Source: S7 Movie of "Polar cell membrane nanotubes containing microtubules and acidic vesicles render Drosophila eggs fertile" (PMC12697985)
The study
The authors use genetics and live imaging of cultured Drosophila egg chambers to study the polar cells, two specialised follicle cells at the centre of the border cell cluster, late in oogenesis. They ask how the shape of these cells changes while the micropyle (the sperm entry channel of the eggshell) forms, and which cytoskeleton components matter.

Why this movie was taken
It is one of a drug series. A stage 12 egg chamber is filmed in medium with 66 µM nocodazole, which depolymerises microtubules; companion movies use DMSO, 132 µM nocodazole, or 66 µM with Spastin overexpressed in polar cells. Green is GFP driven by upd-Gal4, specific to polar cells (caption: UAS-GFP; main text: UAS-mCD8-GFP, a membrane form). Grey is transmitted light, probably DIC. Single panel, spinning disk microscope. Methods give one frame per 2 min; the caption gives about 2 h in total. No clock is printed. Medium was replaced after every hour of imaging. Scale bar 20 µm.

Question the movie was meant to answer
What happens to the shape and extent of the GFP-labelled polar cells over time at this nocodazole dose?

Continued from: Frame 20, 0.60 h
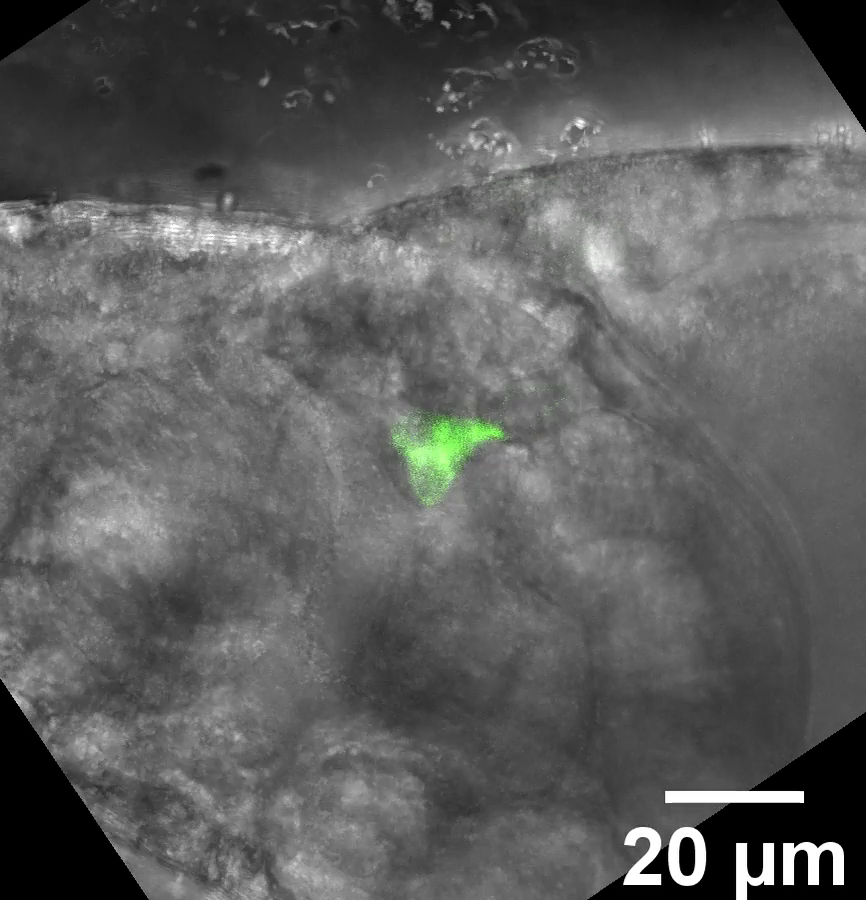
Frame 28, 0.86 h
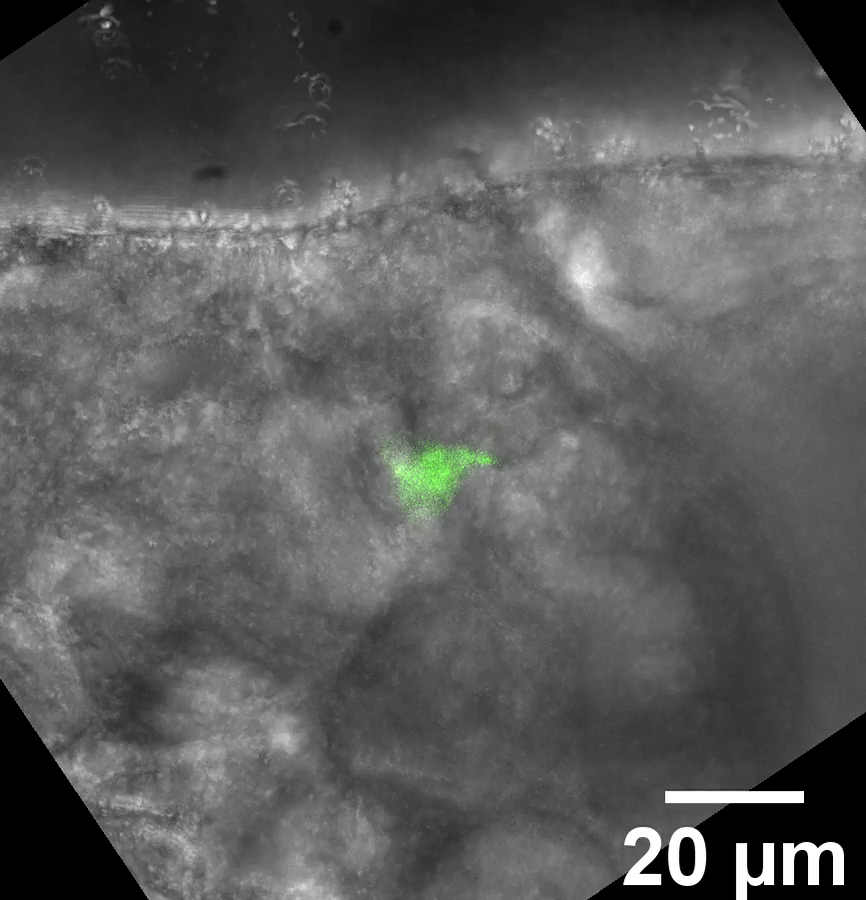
The polar cells go on drawing the stub out into a finger over another quarter hour in nocodazole. Its outer part narrows from a wedge to about 2 µm wide, and its tip now stands about 3.5 µm clear of the broad bodies, up from 2.5 µm, while the pair's span stays near 16 µm. The finger therefore forms mainly by reshaping the wedge. Loss of microtubules that fill the process could thin it, but the DMSO companion's stub also narrows into a finger, so the drug need not be the cause. The bodies become dimmer and more diffuse over the same period, so a different section through the cells could contribute.

The faint loop around the neighbouring cell remains traceable until about 0.67 h and is then lost, as the section through that cell changes.

The pair is carried about 3 to 4 µm, mostly deeper from the chamber edge, and a landmark in the follicle cell layer over the oocyte moves almost as far. The oocyte boundary blurs, a rounded nurse cell outline disappears and another sharpens, while the indentation flattens again. These changes favour renewed rolling of the chamber over polar cell migration.

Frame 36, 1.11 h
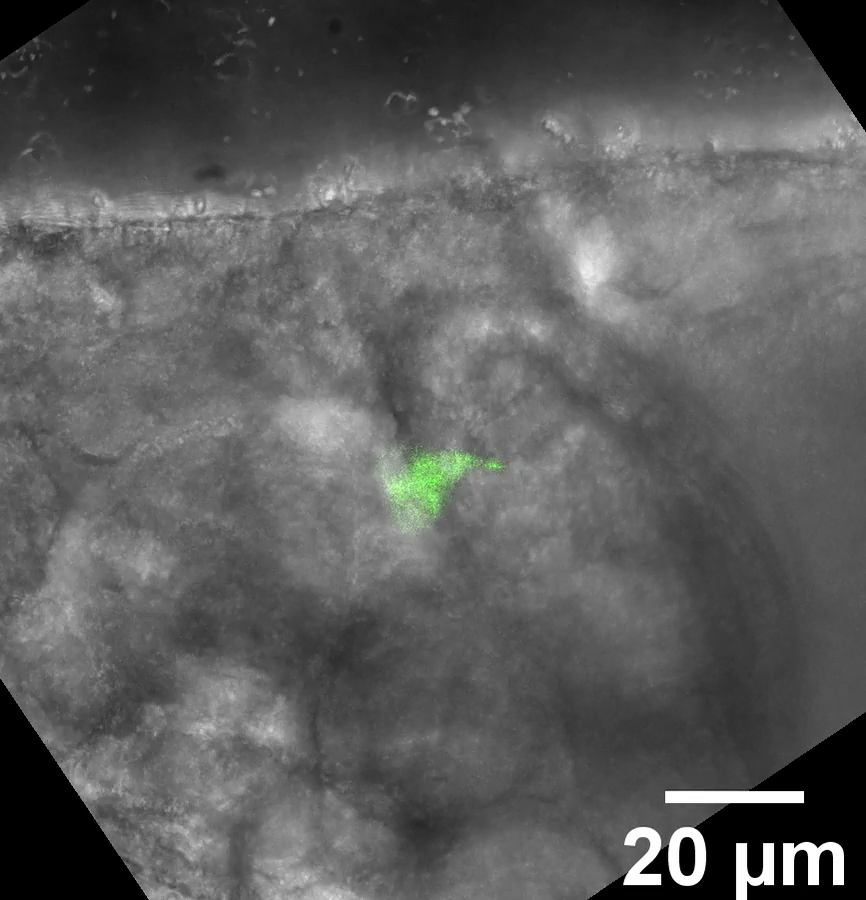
The polar cells lengthen their finger after more than an hour in nocodazole. Its free part, beyond the broad bodies, grows from about 3.5 to over 5 µm, while its width 5 µm behind the tip falls from about 5 to under 3 µm. The outer finger is 1 to 2 µm wide, and faint and nearly interrupted near its middle by the end. The pair now spans about 17 µm. A similar change of stub into longer finger happens in the DMSO companion, so outgrowth appears to continue in the drug; the faint middle is what may be abnormal, although a partly out-of-focus process could look the same.

The lengthening comes mostly from the bodies, which move about 1 µm away from the oocyte while the tip moves about 1 µm toward it. The follicle cell landmark also moves slightly toward the oocyte, so relative to the oocyte's covering cells the tip hardly advances and the bodies draw back by nearly 2 µm. An anchored tip with receding bodies would do this, as would a process growing at its base.

Nurse cell outlines still come and go and the curved oocyte boundary sharpens, so the section keeps changing and the bodies remain diffuse.

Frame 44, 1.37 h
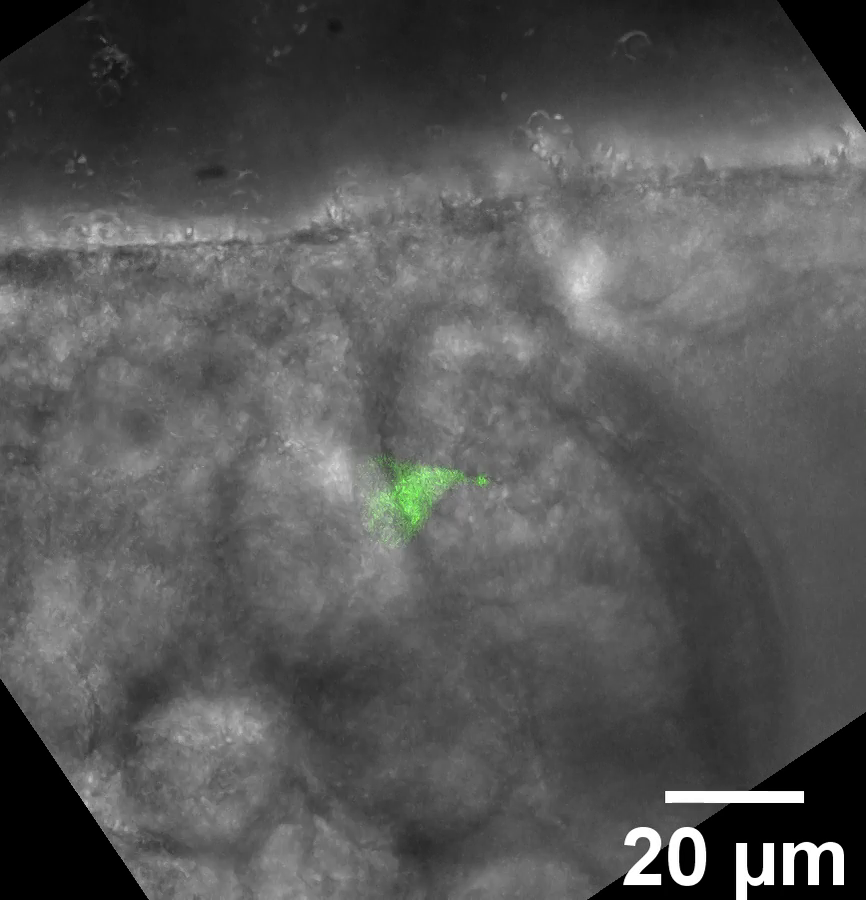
The polar cells keep extending their process toward the oocyte after well over an hour in nocodazole. The free finger lengthens from over 5 to about 6 µm, although the pair's overall span stays near 17 µm, because more of the tapered base is drawn into the finger. A faint neck about 1 µm wide now leads to a small GFP bead at the tip, and a similar near-break appeared at about 1.14 h. The neck's signal dips repeatedly but recovers, so severing is not shown. A thin membrane tube poorly supported by microtubules could pinch and bead in this way, but beading can also arise from uneven membrane composition or tension, as modelled for membrane nanotubes (PMC7018976), and a neck dipping out of focus would look the same.

Bodies and tip move together by about 3 µm. The follicle cell landmark and oocyte boundary move similarly, so the chamber is probably carrying them. Nurse cell outlines keep appearing and vanishing, and the polar cell bodies remain diffuse. Retraction of the process remains unsupported.

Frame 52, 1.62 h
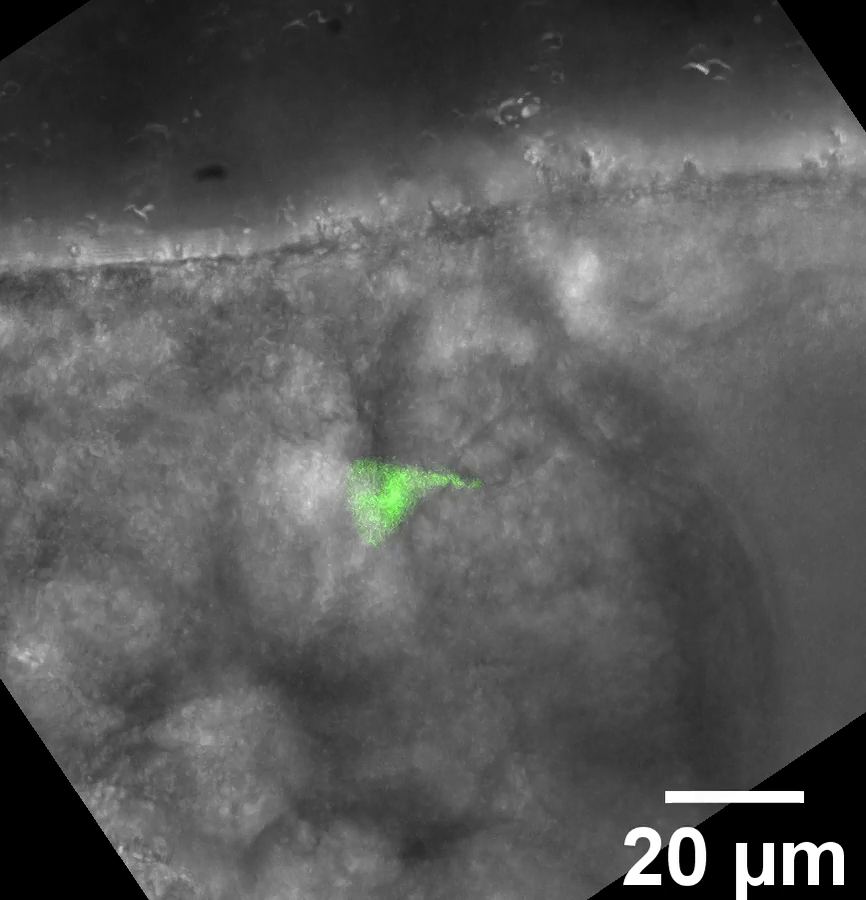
The polar cells keep a continuous, still lengthening process toward the oocyte after more than an hour and a half in nocodazole, so the near-break at 1.37 h was not severing. The bead and faint neck come and go within minutes, and by the end an unbroken GFP finger 1 to 2 µm wide runs nearly 8 µm clear of the bodies. Such quick reversals suggest the neck dipping out of focus more than progressive pinching.

The bodies shift about 3 µm away from the oocyte but the tip only about 1 µm, so the pair now spans about 19 µm. The follicle cell landmark moves less than 1 µm, so the bodies truly draw back from the cells covering the oocyte while the tip holds its place. The process may be growing to keep contact, or passively stretched between an anchored tip and receding bodies; a flatter view would also lengthen it.

The bodies have regained a crisper outline while the finger stays narrow, so poor focus is a weaker explanation for its shape. A narrow finger also forms in the DMSO companion, however, so this does not by itself show a drug effect, and whether the microtubules are gone is not shown.

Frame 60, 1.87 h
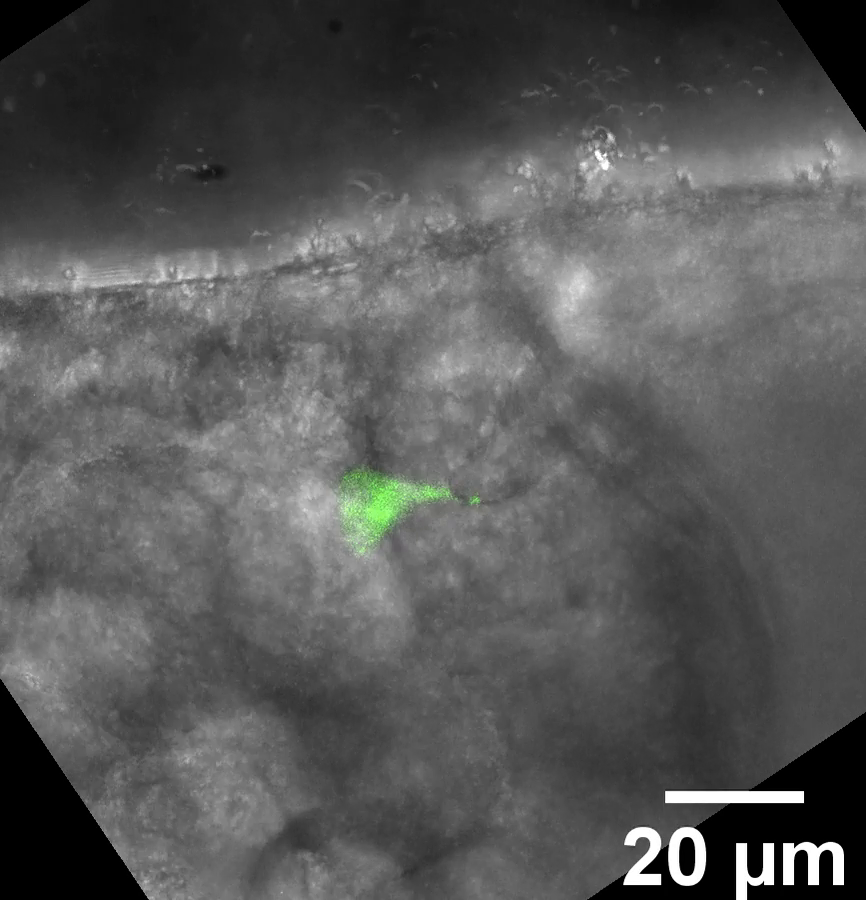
The polar cells hold a still longer process toward the oocyte after nearly two hours in nocodazole, but its GFP is no longer continuous. A neck opens briefly at 1.65 h, then appears again by about 1.71 h and lasts to the end, leaving a tip bead separated by 1 to 2 µm of almost no signal. This break is more sustained than earlier ones, so local thinning deserves more weight than I gave it at 1.62 h. The DMSO companion's finger stays continuous even when dim, which makes the gap the best candidate for a drug effect here. A thread of membrane may still join the parts: a fine dark seam in the transmitted light crosses the gap and continues past the bead, probably the cell border along which the process runs. Because the seam is visible, focus alone explains the gap less easily, but severing is not shown.

The bead now reaches about 9 µm clear of the bodies, and the pair spans about 20 µm. Relative to the follicle cells over the oocyte, the bodies draw back by roughly 1 µm and the bead holds its place or advances slightly. Growth or passive stretching of an anchored process would fit. The nurse cell edge also moves inward about 3 µm and new outlines appear, so tilt may add apparent length. Retraction of the process is not seen.

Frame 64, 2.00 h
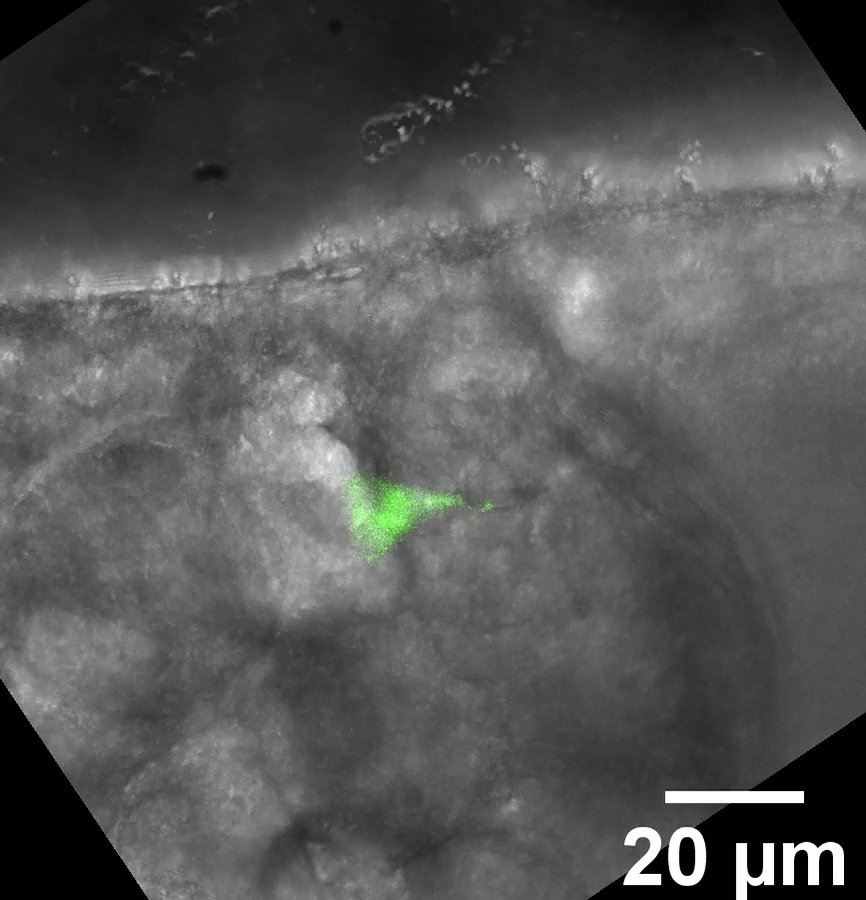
The polar cells end two hours in nocodazole still polarised, with a long, interrupted process reaching about 9 µm clear of the bodies toward the oocyte. The GFP gap before the tip bead widens slightly to about 2 to 3 µm, although by the end a few faint specks lie within it. With the dark seam still crossing the gap, this favours a fine membrane thread over severing. The bodies now show more internal contrast, including a dimmer patch that could be a nucleus, so poor focus explains the gap less well, though the process itself may still tilt.

Bodies move about 1 µm toward the oocyte and the bead nearly 2 µm, while the follicle cell landmark moves less than 1 µm. The pair spans about 21 µm. Nurse cell tissue beside the polar cells gains a sharper rounded edge and a new arc appears, probably from continued rolling or local rearrangement.

Overall, a broad stub became a long finger in the drug. The DMSO companion makes the same change and ends with a free finger of about 11 µm, so 66 µM nocodazole did not stop outgrowth in this chamber. What differs is the break near the tip, which the DMSO finger does not show. Incomplete loss of microtubules, or actin-driven growth without them, could explain continued outgrowth; tubulin is not imaged, and these are single chambers.

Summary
Two polar cells at the centre of the border cell cluster send a process toward the oocyte, thought to keep the sperm channel open while neighbouring follicle cells secrete eggshell around it. Microtubules may stiffen and supply this process; nocodazole should weaken or remove them, though this movie does not show tubulin.

At the start, upd-driven GFP filled two bodies and a stout stub whose tip stood barely 1 µm clear of the broad bodies. Until about 0.4 h the shape flickered between knob and point as the chamber rocked. The stub then narrowed and lengthened into a finger: about 2.5 µm clear of the bodies at 0.60 h, 3.5 µm at 0.86 h, over 5 µm at 1.11 h, nearly 8 µm at 1.62 h and about 9 µm at 2.00 h. The whole pair lengthened from about 15–16 to 21 µm. From about 1.71 h a gap, finally 2–3 µm long, separated a tip bead from the rest. Faint strands beyond the stub at 0.00–0.22 h returned at about 0.41–0.67 h as the outline of what looks like a neighbouring cell, so their loss is not evidence that the process retracted.

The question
Largely answered for this chamber: at 66 µM nocodazole the polar cells keep two bodies and still extend a process. Measured the same way, the free finger grows from below 1 µm to about 11 µm in the DMSO companion and from about 1 to 8.5 µm in an untreated one, each over a stated two hours, so outgrowth here is in the control range and its narrowing is not a drug effect in itself. At 132 µM it stays below 2 µm for most of the movie, reaching about 3 µm only at the end, and with 66 µM plus Spastin no finger forms. Together these fit partial microtubule loss at 66 µM and a process that fails when loss is greater. The sustained gap, absent from the DMSO finger, may be a mild defect. Single chambers, different starting shapes, rolling, focus and the unknown time already in drug limit the comparison. Steady bleaching does not explain the dimming, because total GFP falls until about 1.1–1.5 h and then partly recovers.

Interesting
1. The early strands form a loop around a cell-like body beside the stub (clearest at 0.44–0.63 h), and the finger later runs along the dark seam at that cell's border. The polar cells may use a neighbouring border cell as a track. Faint strands also appear in an untreated and the 132 µM movie, so they are probably not a drug effect. Moderate confidence in the outline, low in the cell's identity; label border cells separately and take z-stacks.

2. From 0.67 to 2.00 h the bodies move about 5 µm away from the oocyte relative to the follicle cells covering it, while the tip advances only about 1 µm. The process may lengthen mainly because its tip is anchored and its bodies recede with the shrinking nurse cells. Moderate confidence in the movement, low in anchorage; cut the finger by laser, reduce E-cadherin and image tubulin with membrane.

3. The nurse cell edge moves inward by over 20 µm across the movie, while the edge over the oocyte moves only about 3–6 µm. The chamber probably pivots, perhaps with nurse cell shrinkage or muscle contraction that could pull on the process. Moderate confidence in the uneven movement, low in its cause; immobilise chambers, remove the muscle sheath and track landmarks in 3D.

